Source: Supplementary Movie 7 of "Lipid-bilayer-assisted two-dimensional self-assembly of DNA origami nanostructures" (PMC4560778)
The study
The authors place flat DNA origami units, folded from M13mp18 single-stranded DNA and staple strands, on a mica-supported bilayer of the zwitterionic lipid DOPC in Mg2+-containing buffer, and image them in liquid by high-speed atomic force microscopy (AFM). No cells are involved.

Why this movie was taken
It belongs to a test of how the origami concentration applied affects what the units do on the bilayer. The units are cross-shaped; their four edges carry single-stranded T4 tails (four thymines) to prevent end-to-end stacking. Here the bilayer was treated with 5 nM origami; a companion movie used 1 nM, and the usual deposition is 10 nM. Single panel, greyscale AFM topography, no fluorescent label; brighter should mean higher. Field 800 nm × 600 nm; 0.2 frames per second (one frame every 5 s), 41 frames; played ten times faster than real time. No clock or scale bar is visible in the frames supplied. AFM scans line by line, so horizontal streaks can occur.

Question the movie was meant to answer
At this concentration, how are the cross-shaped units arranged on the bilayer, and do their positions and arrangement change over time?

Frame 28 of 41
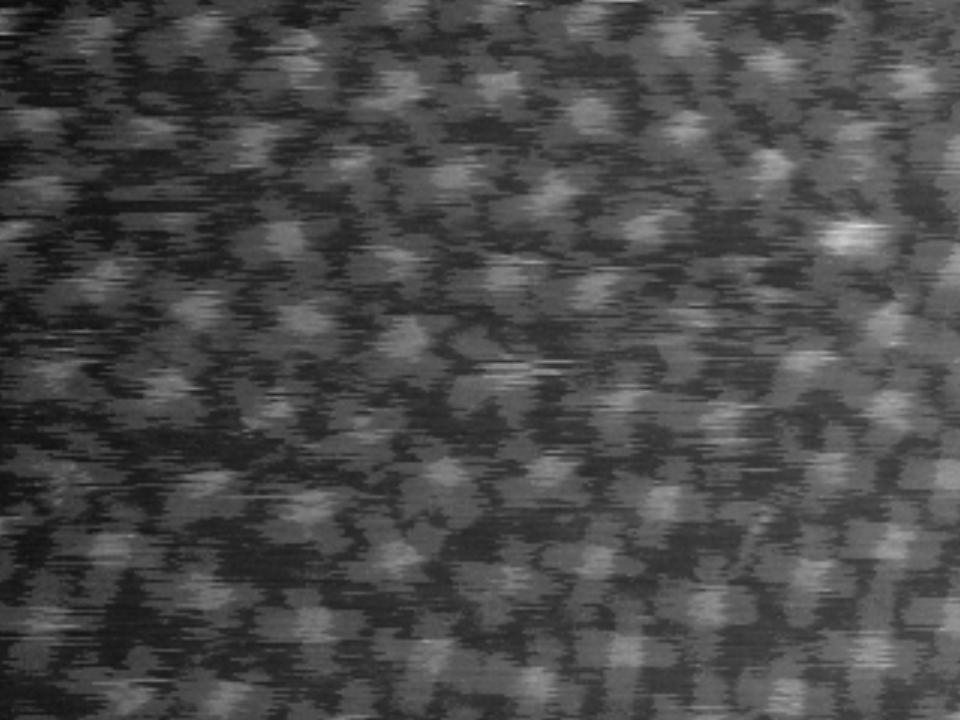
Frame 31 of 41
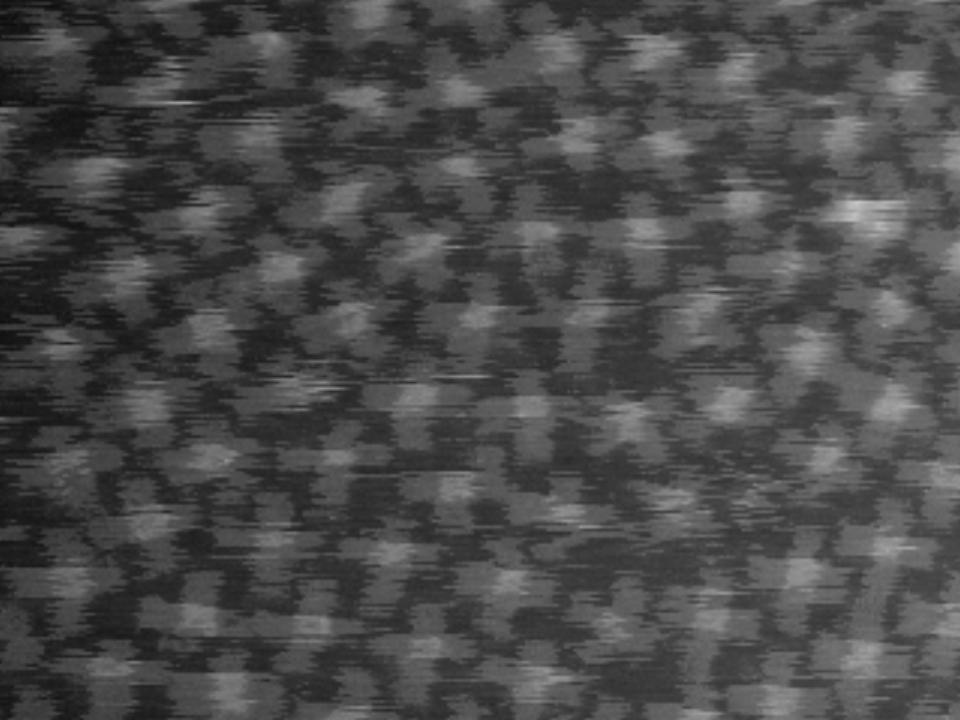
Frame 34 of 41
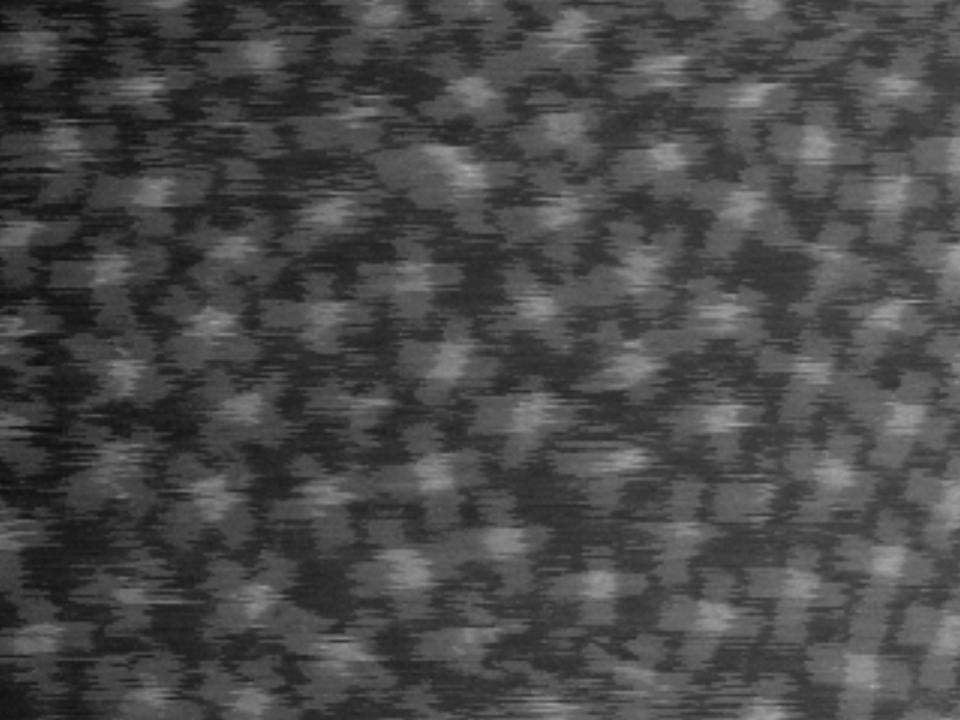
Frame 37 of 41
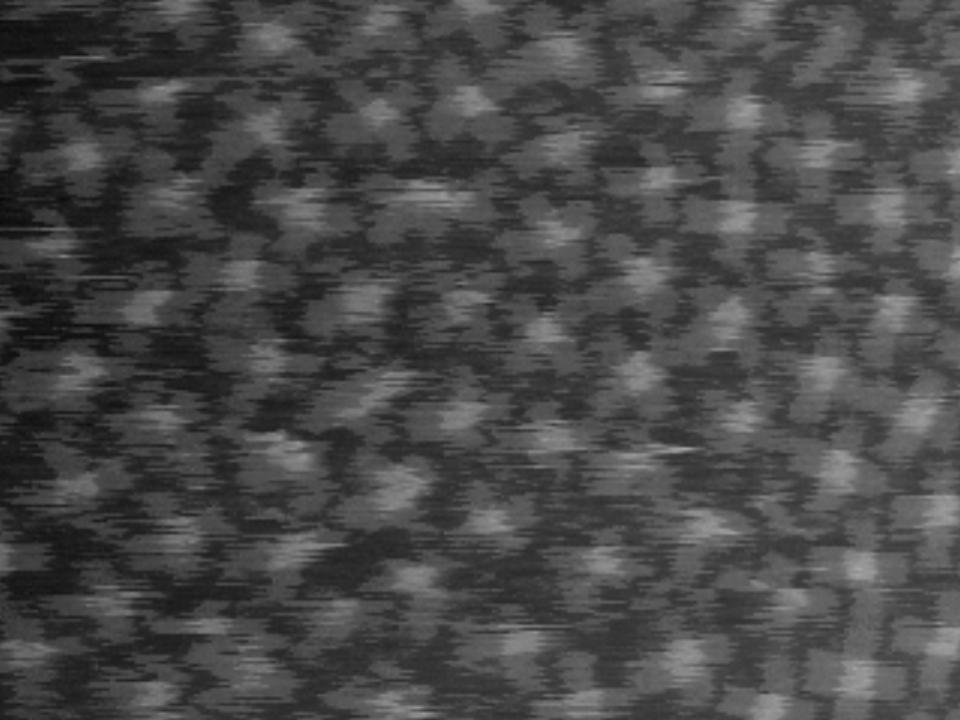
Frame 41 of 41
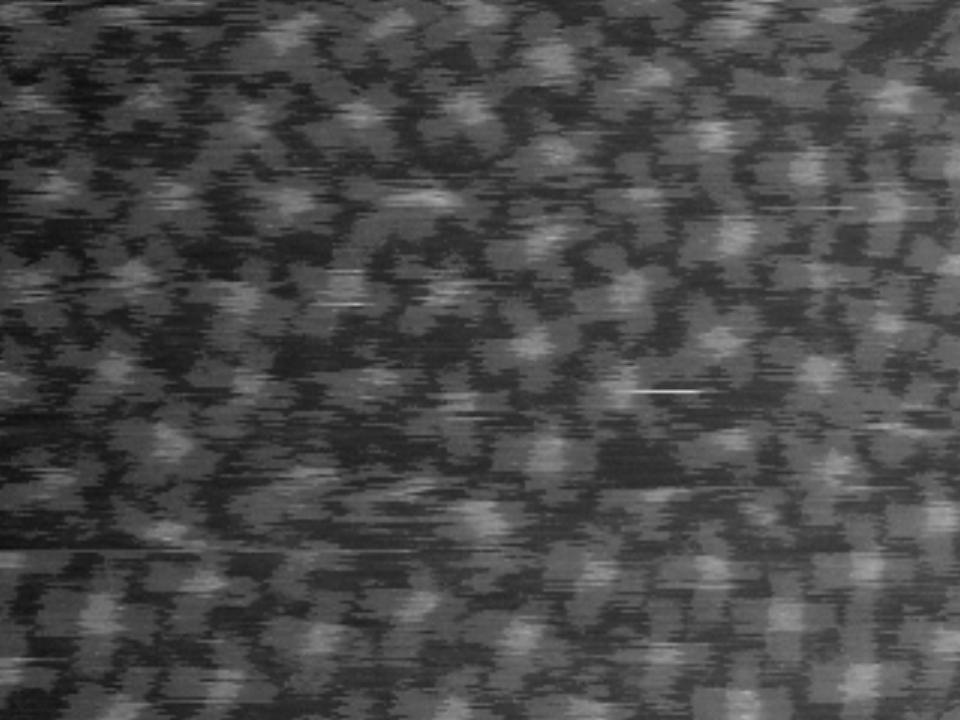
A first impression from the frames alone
A mobile region and a caged region coexist side by side for over a minute. Seen: units at lower right typically shift 5–10 nm per scan in frames 28–31 while units left of and below centre smear and repack. In frames 37–41, 33 of 36 centre and right units link near one site but only 10 of 27 at the left. Uniform drift cannot do both. Inference: this resembles dynamic heterogeneity, or ordered and fluid phases in coexistence. A density gradient, bilayer difference or uneven tip load across the field could produce the same split.

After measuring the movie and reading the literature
DNA crosses quieten on one side, cause unknown
In the last 65 seconds of one movie, DNA crosses on the right of the field move much less between scans than those on the left, although both sides are equally crowded, but the change lies along the scan direction, so the microscope may be the cause.

The deciding tests, rotating or offsetting the scan and varying tip force, cannot be run on these files, and the one sample-side mechanism I could test came out negative. What follows is a real contrast in one movie with an undecided cause.

Cross-shaped DNA origami with anti-stacking tails form a loose crowded layer at 5 nM. Seen: in frames 28-40 the share of units moving under 15 nm in 5 s rises from 0.34 in the left quarter to 0.80 in the right. The right side is quieter in 12 of 13 frame pairs, against 10 of 20 in frames 1-20 and 2 of 7 in frames 21-27. Drift corrected by thirds and a detection-free correlation agree. Over frames 37-41, 33 of 40 centre-and-right units but 5 of 19 left units stay near one site, close to the reader's count; over frames 28-32 only 13 of 41 do. The quiet zone reaches the middle third only at the end. The right quarter had been fairly quiet in frames 1-10 and then loosened, so mobility fluctuates.

Crowding does not explain it. The apparent spacing gradient is scan stretch: divided by the ordered Movie 5 lattice, spacing is flat (1.08-1.10), and late steps do not track local area. Four-fold positional order is equally low on both sides, giving no support to ordered and fluid coexistence; arm orientation was not measured.

Cause, untested. A linked pair that stays at lower right from frame 21 looked like an anchor, but within the right third step size is unrelated to distance from it (rho 0.046, n = 270) and follows x instead. The gradient lies along the fast scan axis within about 15 degrees, the x scale is uneven, and hexagons in Supplementary Fig. 13h smear on the same side. These favour a scan-linked effect, about 45%. Against it are the late onset, steady tilt, contrast and noise and the absence of fast-axis dragging. A stickier patch of sample is next, about 35%.

The paper reports only apparently random motion, and Fig. 13b shows what look like early frames, before the split. The nearest papers opened describe restricted origami on solid-ordered lipid and mobile origami on fluid lipid, a designed difference absent here. What is left as new, late uneven slowing without a density difference in pure DOPC, rests on one episode and I give it 12%.

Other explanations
1. Local sample difference, such as a stickier bilayer patch or firmer adhesion at the right (about 35%). For: onset, spread, steady image quality; field drift in frames 1-21 could have brought a patch in from the right. Against: the match to the scan axis; the linked-pair version failed. Drift after frame 28 (35 nm in y, -17.5 nm in x) is too small to tell whether the zone follows the sample.

2. Spontaneous dynamic heterogeneity in a dense fluid (about 15%). For: equal spacing and order with unequal mobility; earlier fluctuations in mobility. Against: one episode, aligned to the scan axis.

3. Density gradient (about 3%). The main/Movie 5 spacing ratio in frames 28-41 is flat (1.077, 1.089, 1.098, 1.088), and late step does not track local area (rho 0.003, n = 574). Even the tightest area tercile is mobile at left (0.17, n = 30) and quiet at right (0.72, n = 112). Against my reading: in frames 1-27 steps did correlate weakly with area (rho -0.14 and -0.26), with larger steps in tighter spots, possibly mislinking.

4. Ordered and fluid phases (about 2%). Psi4 late is 0.44, 0.45, 0.46, 0.42 against 0.75-0.95 in Movie 5. Arm orientation was not measured, so orientational order is not excluded.

5. Drift, noise or contrast alone: not supported.

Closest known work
Nearest, opened in passages: PMC9853508, a review of origami lattice dynamics. It describes mobility set by bilayer fluidity and charge, with aggregation-prone origami on solid-ordered lipid and ordered lattices on fluid lipid. Same: mobility set by the local substrate. Differs: two lipid phases by design. PMC9268156 (opened), a review, says outright that origami movement is restricted on the solid-ordered phase relative to the disordered phase.
PMC4560778 (source, opened in passages): same movie, random motion only.
PMC12058615 (opened): origami on mica; warns that fast scanning may disturb order, but finds only minor influence on it.
PMC7496922 (search opening only): tip effects in HS-AFM on origami, weaker interactions may be disturbed.
Left as new, if the scanner is excluded: a late, uneven slowing in one pure-DOPC layer without a matching density difference. Searches on heterogeneity, coexistence and jamming gave no match; they cover titles and abstracts of open papers only.

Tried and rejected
Pinning centred on the lower-right linked pair: tested and not supported. Tip dragging along the fast axis: no late x/y anisotropy on either side, which counts against a simple tip-push but not against a load change. Raw density gradient: shown to be scan stretch by Movie 5. Psi4 was validated on Movie 5 and on a jittered copy (0.53-0.59). A full-resolution correlation run gave no output and was redone at 320x240. Line-to-line streakiness is only modestly split (late 0.279 left, 0.229 right; early 0.276 and 0.251), so sub-second motion differs far less than 5 s motion. Long-lag track statistics at the left lose tracks (3 at lag 10) and were not used; at the centre-right, root-mean-square displacement reaches 41.5 nm by lag 10, so not all of that region is caged. Voronoi means had border outliers; medians used.

